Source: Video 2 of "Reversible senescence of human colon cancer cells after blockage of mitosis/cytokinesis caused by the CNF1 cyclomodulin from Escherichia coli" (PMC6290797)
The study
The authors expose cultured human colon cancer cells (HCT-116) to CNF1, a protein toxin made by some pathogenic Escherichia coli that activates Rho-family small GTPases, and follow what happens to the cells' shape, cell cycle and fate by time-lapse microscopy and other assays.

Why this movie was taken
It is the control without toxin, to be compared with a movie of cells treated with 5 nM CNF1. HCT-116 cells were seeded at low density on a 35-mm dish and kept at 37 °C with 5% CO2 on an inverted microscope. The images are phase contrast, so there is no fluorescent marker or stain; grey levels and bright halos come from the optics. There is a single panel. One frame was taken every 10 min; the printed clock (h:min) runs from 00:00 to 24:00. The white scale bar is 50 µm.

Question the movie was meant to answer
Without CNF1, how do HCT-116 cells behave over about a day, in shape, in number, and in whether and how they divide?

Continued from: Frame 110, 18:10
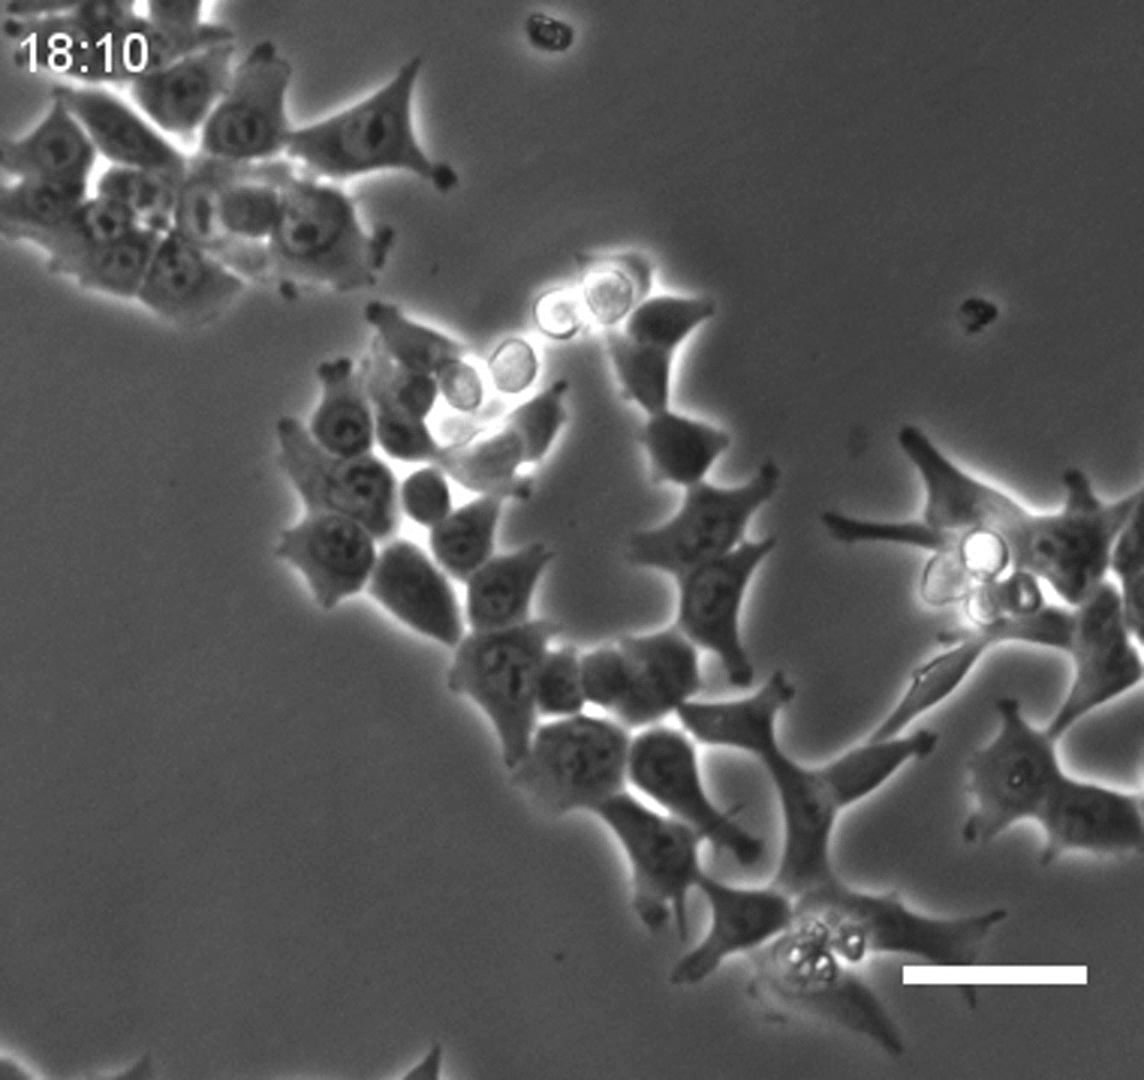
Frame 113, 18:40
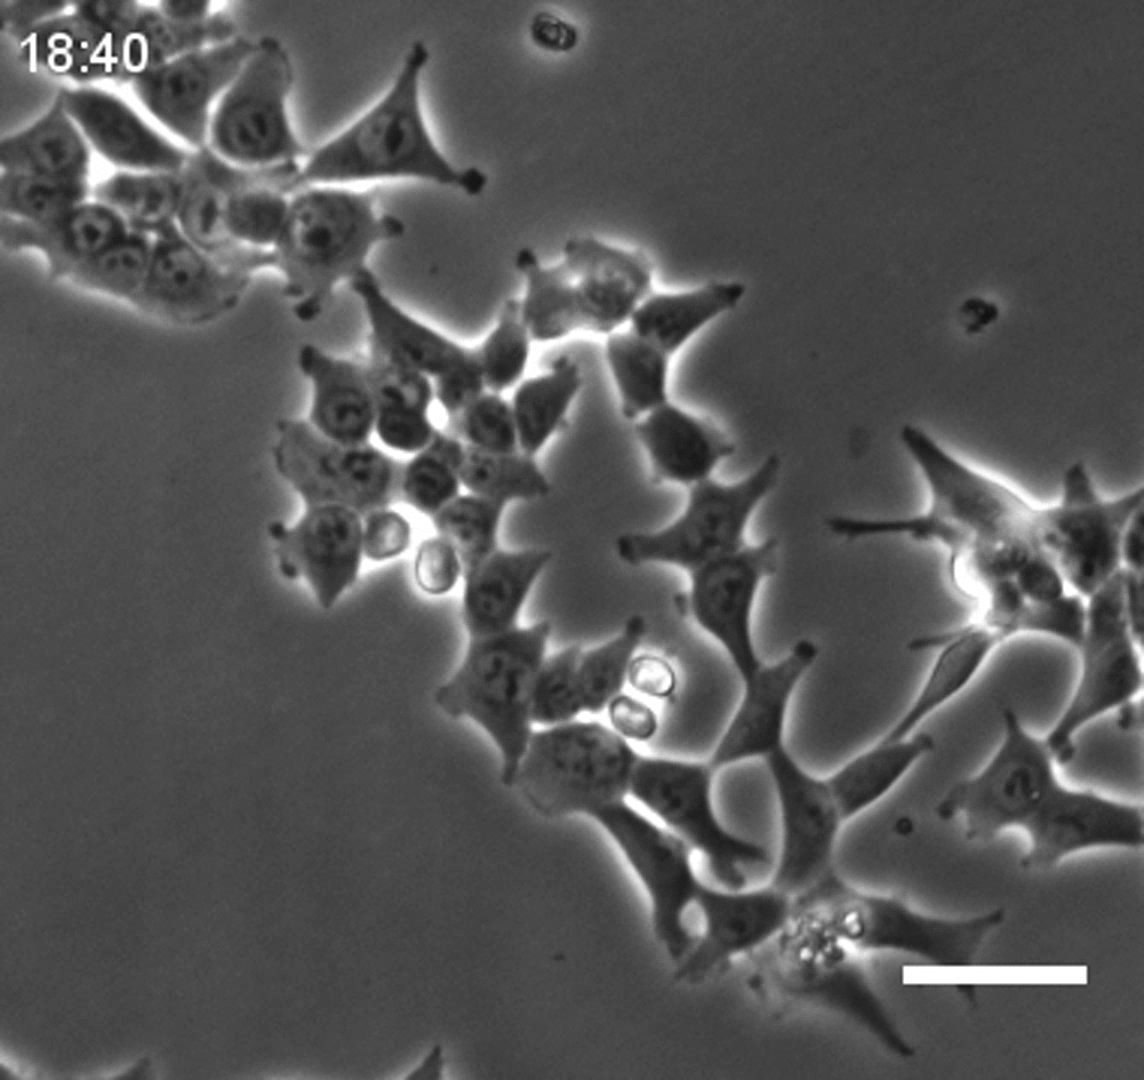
Two more HCT-116 cells divide almost in step while the earlier daughters leave mitosis. The left-border cell that had lost its nucleolar detail and a cell on the lower border of the gap are both angular and attached at 18:20, spheres at 18:30 and two bodies at 18:40. Since the left cell looked prophase-like by 18:10, these cells probably begin mitosis while still attached. Full rounding comes late, and anaphase with RhoA-driven cleavage fits within about 10 min.

The lower cell's rounding also breaks its contact with the spindle cell beside it, so the gap opens into the neighbouring space.

Above the gap, the bright bodies darken from 18:20 and by 18:40 are tapered or flat, some with ruffled tips, confirming exit from the earlier burst. The right-hand quartet largely flattens too, with one bright edge remaining and overlap still preventing a count. An upper central cell lengthens toward the upper-left island, probably by Rac-driven protrusion, and nearly bridges the two groups.

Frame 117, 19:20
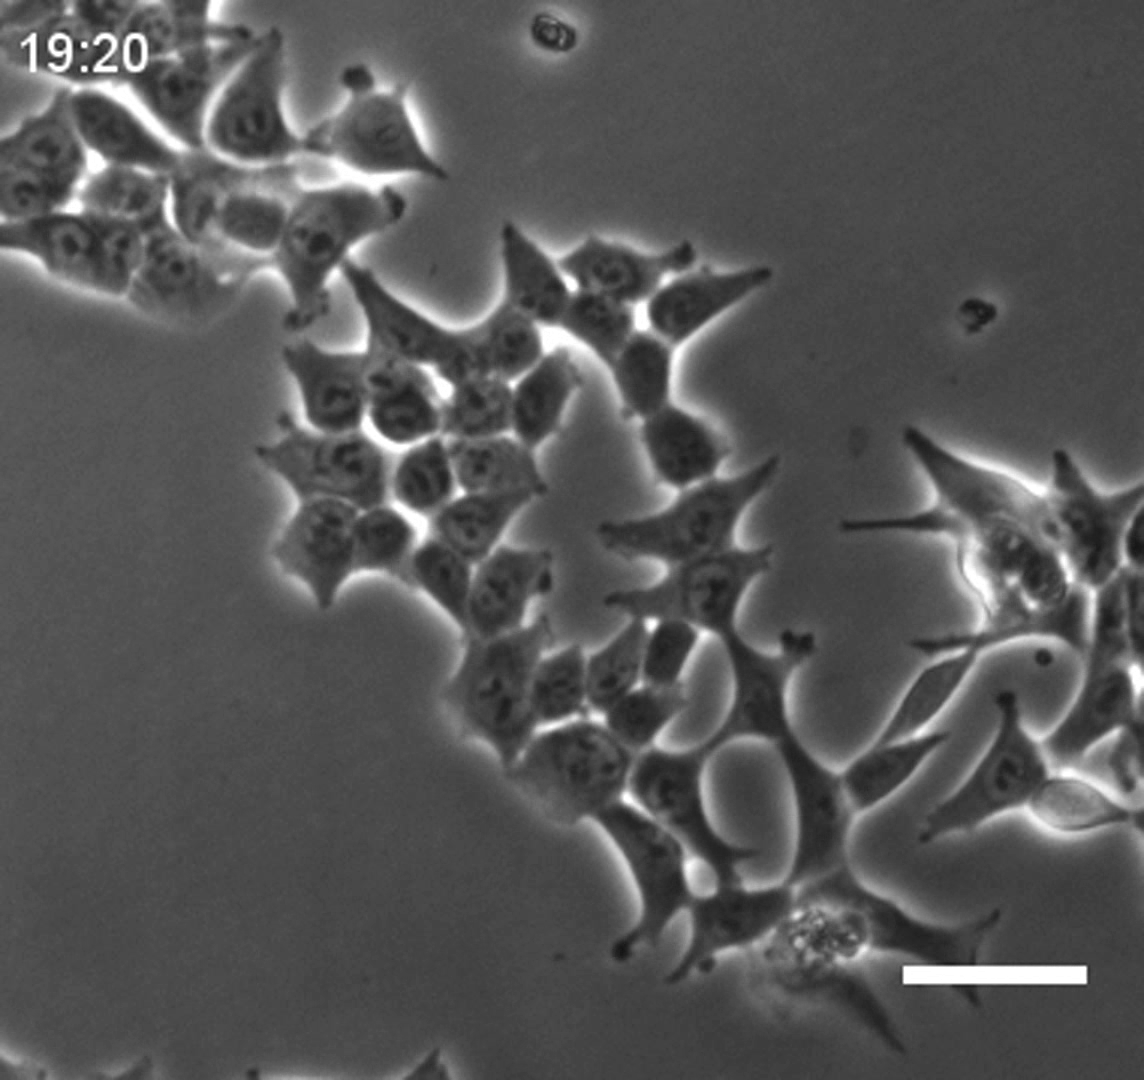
The second mitotic burst ends in the central cluster, where HCT-116 daughters are back on the substrate and no bright, rounded cells remain. Both pairs that had just cleaved dim by 18:50 and are dark and angular by 19:00, so re-attachment takes about 20 min here, against hours for the slowest earlier daughters. Their cortices probably soften as Rac-driven protrusion and integrin adhesion resume. The lower pair wedges against its neighbours and appears to meet the spindle cell again, re-closing the breach its mother's rounding opened. Above the gap, overlapping daughters settle into separate flat cells. The main gap narrows little, as its border cells mostly consolidate contacts.

The upper central cell now appears to touch the upper-left island. That island's triangular cell pulls in its long tips by 19:00, then extends a new ruffled one, so it is repolarising.

In the right-hand group, one of a flat pair narrows into a bright lens by 19:20, possibly rounding for mitosis, though retraction alone could explain it. The beaded cell stays fragmented.

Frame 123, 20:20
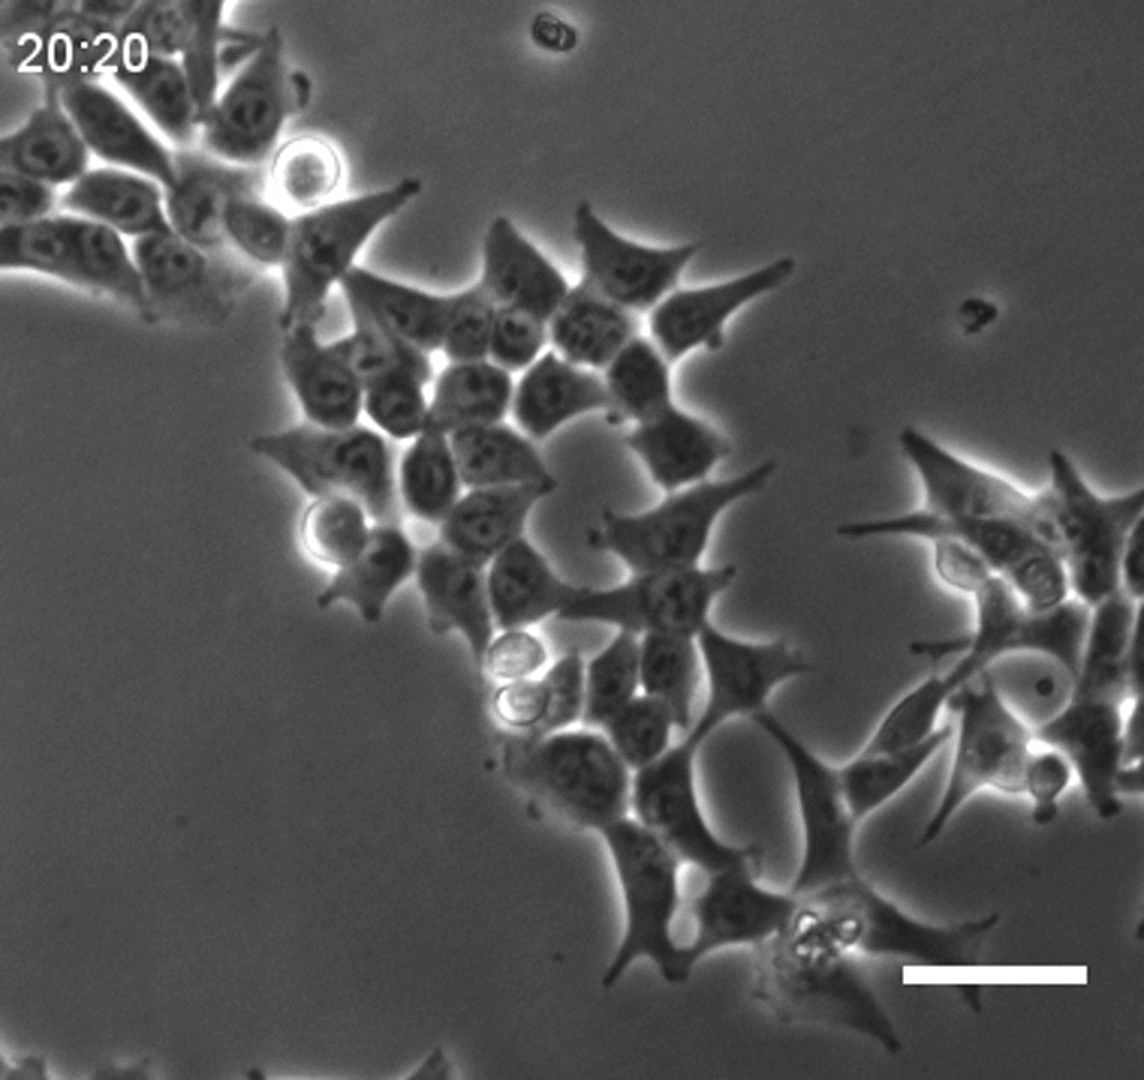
HCT-116 cells start dividing again while the interphase cells between them close ranks, so the quiet at 19:20 was a pause in the central cluster, not the end of its mitoses. In the right-hand group, the lens-shaped cell is a sphere by 19:30 and two bodies by 19:50, confirming mitosis; one daughter now seems to flatten while the other stays small and blebbed. At the cluster's lower left edge, a cell flat at 19:50 rounds by 20:10 and has cleaved by 20:20. Its upper neighbour on that edge loses nucleolar detail by 20:10, then rounds. The upper-left island's triangular cell keeps its tips until 20:00 and is a sphere by 20:10, probably in mitosis.

The central gap narrows as cells on its upper borders meet and a lower inner cell reaches the spindle cell opposite. Rac-driven protrusion followed by cadherin contact probably does this, now that the border daughters have re-spread.

The beaded remains compact into fewer clumps, consistent with late apoptosis.

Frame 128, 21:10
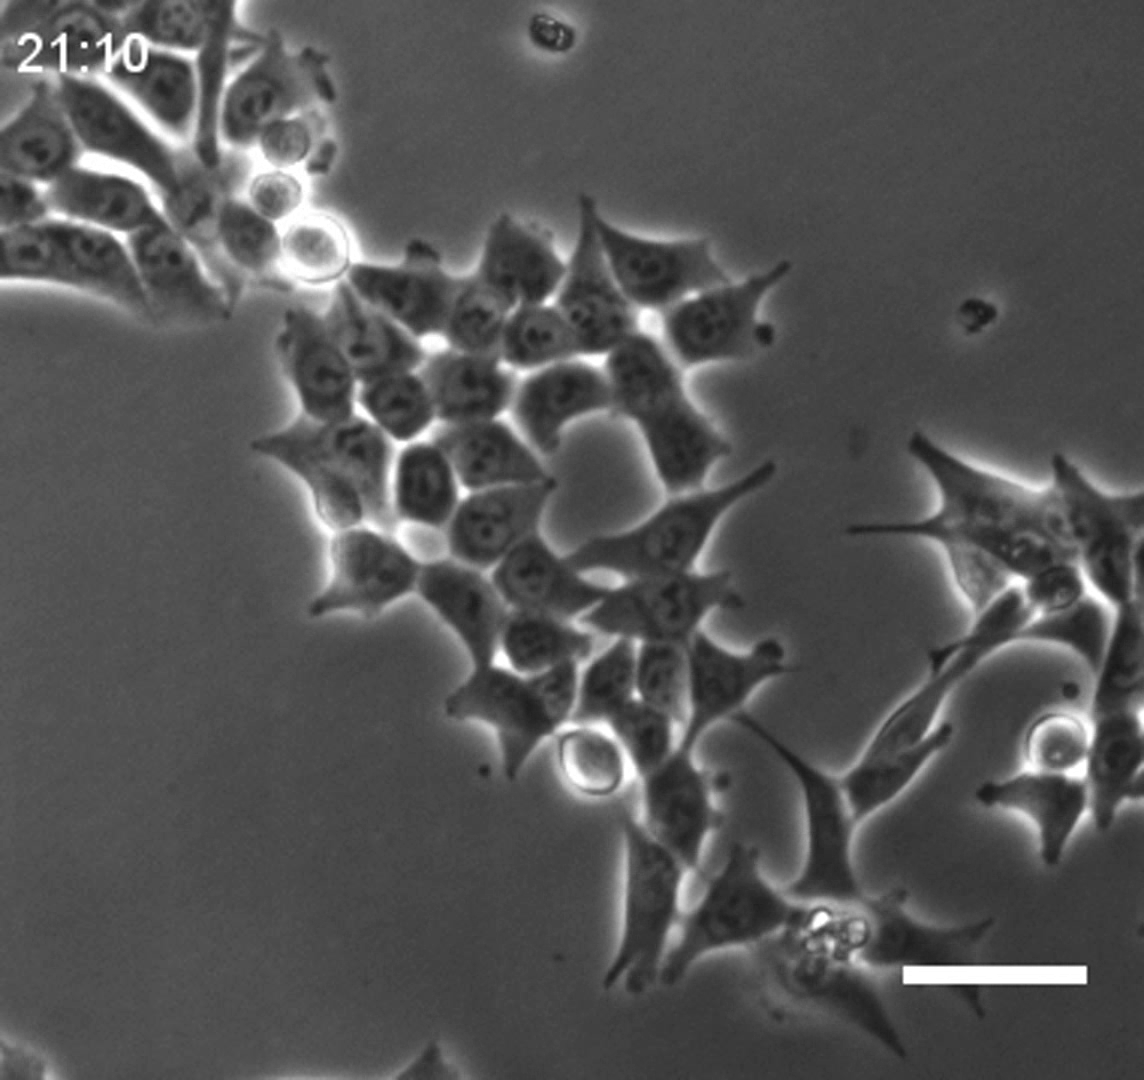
HCT-116 cells complete two more divisions around the cluster's margin while others enter mitosis. The upper-left island's triangular cell and the rounded cell on the cluster's left edge are both two bodies by 20:40, confirming mitosis. The left-edge daughters dim over their neighbours, while the island's pair remains rounded. The pair that cleaved at 20:20 re-spreads faster, darkening by 20:40 and extending feet by 20:50, which fits renewed Rac-driven protrusion.

The island's corner cell, which had joined the upper central cell and reached a process down to the cluster, loses its nucleolar detail by 20:40 and becomes a sphere by 21:00. It gives up its long tip and lower process, weakening the link between the groups, while the upper central cell stays flat beside it. A large lower-edge cell, flat at 20:50, narrows to a lens and is nearly spherical by 21:10. Both are probably entering mitosis. A sphere also appears beside the recent daughters in the right-hand group, and the flat cell that lay there is gone, so this neighbour, not a daughter, has rounded.

The spindle cell below the gap extends its tip to the inner cell opposite, sealing a side cleft while the main gap persists. The beaded remains do not recover.

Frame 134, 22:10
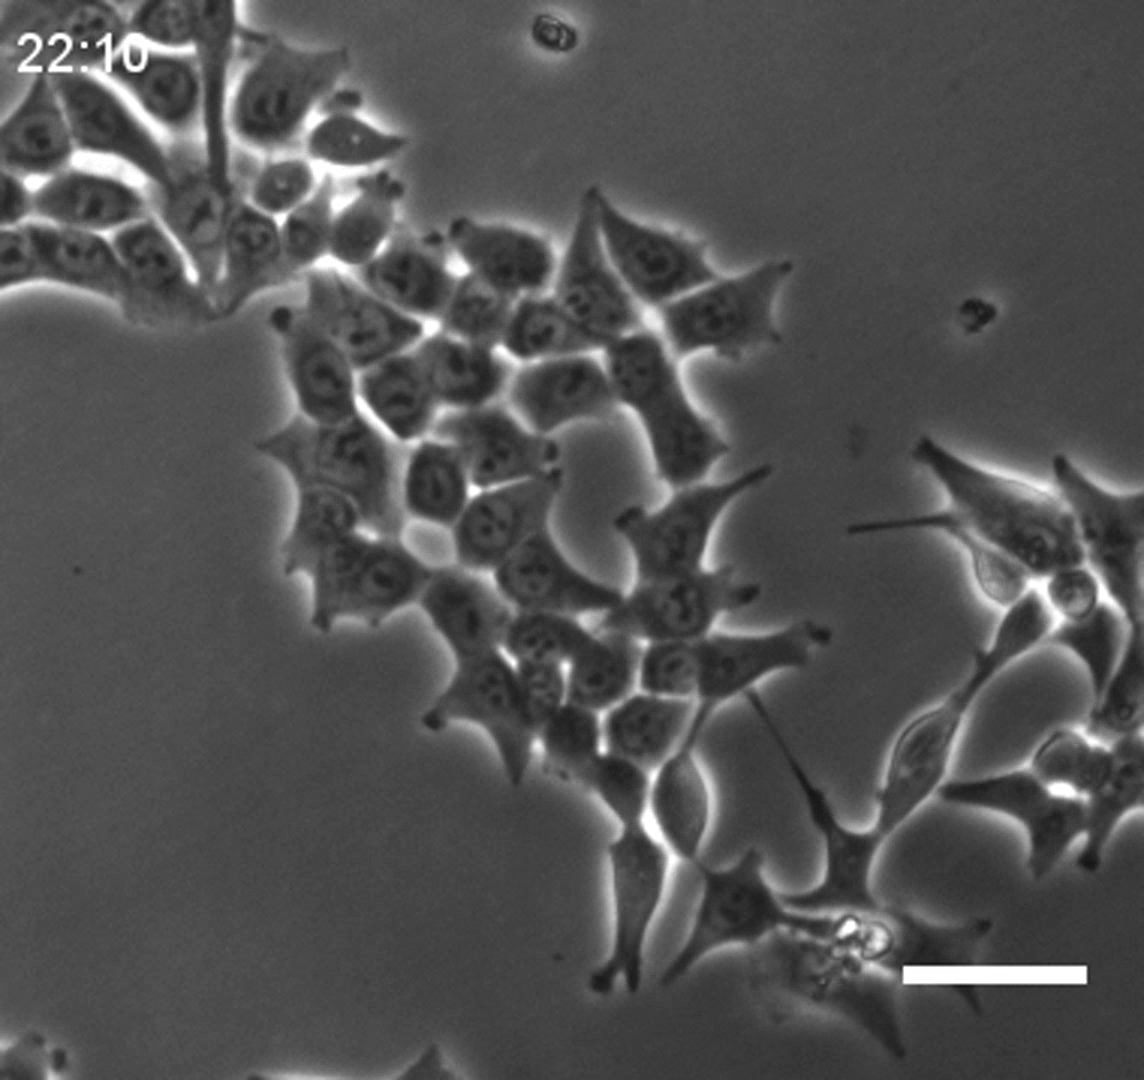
The HCT-116 cells suspected of entering mitosis all divide, and most new daughters quickly regain attachment. The lower-edge cell has cleaved by 21:20 and its daughters are dark and attached by 21:40. The upper-left island's corner cell stays spherical until 21:20, is two bodies at 21:30 and a bright doublet until 21:50. Its daughters then flatten, one with a ruffled tip, and by 22:10 they again link the island to the cluster: division restores the bridge its mother gave up, probably as Rac-driven protrusion and cadherin contact resume. The right-hand sphere is lobed by 21:30 and double by 21:40, but still rounded in part at 22:10.

The triangular cell's rounded daughters and the left-edge daughter also spread, again favouring slow re-attachment over death.

Below the gap, the spindle cell pulls its inner tip back by 22:00, reopening the side cleft into the main gap. A smooth lens-shaped cell near the cluster's bottom and another in the spindle chain may be approaching mitosis, though elongation under tension could look similar.

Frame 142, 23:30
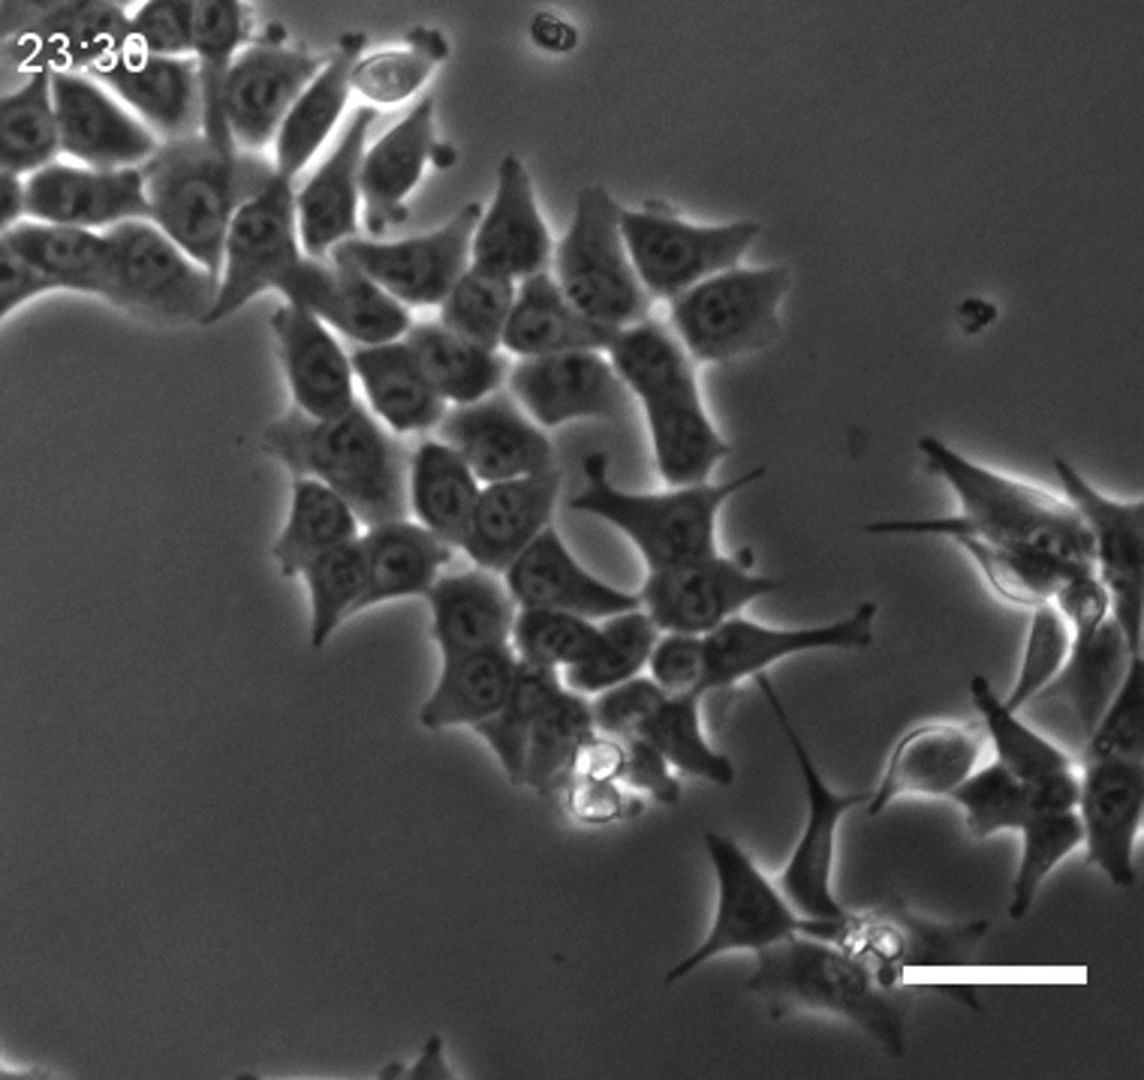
The two long HCT-116 cells at the cluster's bottom divide in turn, adding four daughters to this edge. The suspected lens-shaped cell is a sphere by 22:20 and two bodies by 22:40, confirming mitosis. Its daughters dim by 23:00 and extend ruffled feet by 23:20, probably as cortical tension falls and Rac-driven protrusion resumes. Their lower neighbour stays elongated until 22:50, withdraws its tail at 23:00, is spherical by 23:20 and two bodies at 23:30. Rounding of the first cell also breaks contact with the lower spindle cell, which retracts its tip.

The suspected spindle-chain cell thickens but stays attached and undivided. In the upper-left island, a cell brightens by 22:40 yet keeps a ruffled tip and does not divide; partial detachment or crawling over neighbours fits better than mitosis.

Between divisions, a small left-hand gap in the cluster closes, and a border cell reaches an arm across the main gap, almost partitioning it. The right-hand rounded pair flattens; the apoptotic remains persist.

